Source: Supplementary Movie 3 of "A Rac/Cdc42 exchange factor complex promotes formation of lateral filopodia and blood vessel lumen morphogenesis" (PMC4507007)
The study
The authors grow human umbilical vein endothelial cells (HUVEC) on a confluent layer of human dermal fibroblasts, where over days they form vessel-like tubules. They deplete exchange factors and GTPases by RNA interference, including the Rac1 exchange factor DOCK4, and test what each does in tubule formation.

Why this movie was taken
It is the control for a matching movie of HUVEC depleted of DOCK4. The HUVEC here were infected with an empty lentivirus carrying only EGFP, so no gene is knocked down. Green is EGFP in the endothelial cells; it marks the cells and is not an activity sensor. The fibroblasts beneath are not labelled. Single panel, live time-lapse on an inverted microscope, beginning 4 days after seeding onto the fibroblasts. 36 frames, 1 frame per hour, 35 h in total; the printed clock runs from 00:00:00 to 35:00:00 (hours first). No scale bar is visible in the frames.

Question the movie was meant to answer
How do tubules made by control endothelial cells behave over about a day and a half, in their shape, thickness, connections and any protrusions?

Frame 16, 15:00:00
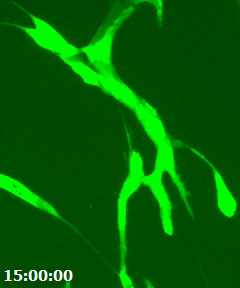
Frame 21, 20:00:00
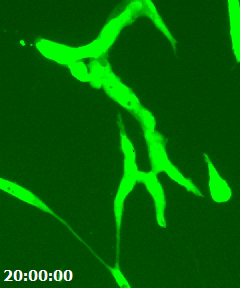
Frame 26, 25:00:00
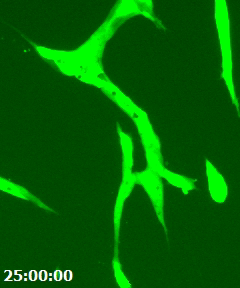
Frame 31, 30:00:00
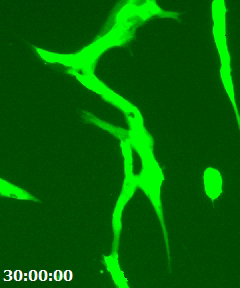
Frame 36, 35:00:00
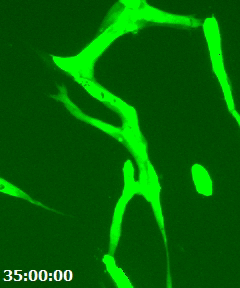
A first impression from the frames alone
Two cells face each other across a gap, withdraw, then approach again about 12 hours later. At 21-22 h the far-edge cell puts out a side process pointing at the fork's flank-derived arm while that arm's tip faces it. The cell then withdraws the process and elongates along its axis. From about 30 h the arm extends toward the same cell, fans out at 33 h and reaches or nearly reaches it at 35 h, while that cell's end moves into view. A repeated, reciprocal choice of the same partner suggests sensing before contact. Matrix or fibroblast strands under tension, a diffusible cue, or processes too fine to see are all possible; this is inference from one pair.

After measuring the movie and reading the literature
A retracted vessel branch later reaches its neighbour
In one pair in a culture dish, an endothelial cell reached toward a vessel branch that was itself pulling back, then withdrew, and about twelve hours later the branch grew across and at least nearly touched it; this is most likely ordinary trial-and-error joining, and one pair cannot show that the two cells chose each other.

What would decide this cannot be run here: fibroblasts and matrix are unlabelled, frames are an hour apart, and there is one pair. So the cause is untested.

What is seen is this. In a control network, a branch and a separate elongated cell near the top right come close, part, and come together again. The gap falls to 35 px at 22 h, reopens to 60 px at 23 h, stays near 50-59 px to 28 h, then closes to 4 px at 34 h, with contact or overlap at 35 h (views).

The word 'reciprocal' does not survive measurement. While the cell pushed its process out at 21-22 h, the branch tip was retreating, from x=181 to 161. When the branch advanced 43 px after 27 h, the cell's near side moved only about 12 px, as the neighbouring oval cell also did. The two took turns. Nor was the branch simply an outgrowth of the flank: the tip facing the cell had entered from above the field, and the flank branch met it by about 15 h. In between, the branch sent a thread elsewhere.

Do protrusions steer toward neighbours in general? In three control movies, 36% of 381 extensions lay within 45 degrees of the nearest cell, against 29% of 338 retractions (p=0.08). Two numbers lean the other way from my reading: extensions exceed random border points (36% against 30%, p=0.0009), and 6 of 12 events around this pair were partner-facing. I infer that tip position explains most of this, but weak guidance remains possible. No thread was shown across the gap; the strongest hints were z=2.0 at 24 h and 2.7 at 31 h, and sensitivity in this movie is unproven.

Of four other movies opened, one (control Movie 5) has a comparable close-part-join sequence, from 9 px back to about 33 px and joined 7 h later. A faint thread already linked that pair, and the authors mark the joining as an anastomosis.

The paper shows this field in Figure 1f, arrows this branch as a lasting protrusion and plots protrusions and anastomoses, but does not describe the sequence. The nearest opened paper documents extension and retraction followed by direct approach to an anastomotic target in zebrafish; repeated touching and separating of endothelial pairs is modelled, after experiments on gels.

I conclude ordinary trial-and-error joining, about 78% likely, with short-range guidance of the last approach the main rival at about 15%. What is left as new is one pair's order of events.

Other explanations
1) Short-range guidance of the last approach (matrix or fibroblast strands under tension, or a diffusible cue), about 15%. For: direct final 43 px; small excess over random boundary; 6 of 12 local events partner-facing. Against: excess over retractions not significant; off-axis thread f28-29. Untestable here.
2) Reciprocal partner choice or memory, about 2%. Against: arm retreated as the process advanced; 1 pair.
3) A pre-existing thread too dim to see, about 5%. For: Movie 5 shows one across a similar gap; z 2.0 at f25 and 2.7 at f32 here. Against: otherwise nothing above noise at f22-31. Movie 5 has a black background, so the sensitivity it proves does not carry over fully to this movie's raised floor.
4) Drift or tissue contraction: contributes at most the far cell's 12 px; cannot cause closure, since the arm moved right against it.
5) Joined outside the field: the cell's upper end is a free tip by f33-35; its lower end leaves the right edge, so not fully excluded.

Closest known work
Nearest opened: PMC12702683 (passages): zebrafish brain tip cells first extend and retract protrusions in various directions, then move directly to the anastomotic target, needing Cxcr4a/Cxcl12b. Same: withdrawal, then direct approach and joining. Differs: in vivo, established target vessels, many cells, mechanism tested.
PMC4133044 (opened passages): model of endothelial pairs repeatedly touching and separating through matrix strain, matching cited experiments (Reinhart-King 2008) on gels. Same: repeated encounter of one pair. Differs: single cells on gels, actual contact. The 2008 paper could not be opened.
PMC6557217 (abstract opening only): filopodia of approaching brain capillaries interconnect before anastomosis; fixed tissue.
PMC6863948 (abstract opening only): regrowth favours new sprouts over abandoned vessels; distant.
Left as new: only that the first reach came from the later target cell, in one pair; not a new kind of behaviour.

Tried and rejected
Drift as the cause of closure (rejected). Repeated frames (none). A faint thread across this gap (not shown; z up to 2.0 at f22-31, 2.7 at f32; sensitivity in this movie not established). Partner-directed protrusion: no clear excess over retractions, small significant excess over random boundary. The automated events include whole-cell shifts and tubule remodelling. Movie 4 alone, which is knockdown, gave the opposite sign: extensions under 45 deg 29% of 84, retractions 46% of 79. Searches found no report of this exact sequence in HUVEC-fibroblast coculture.

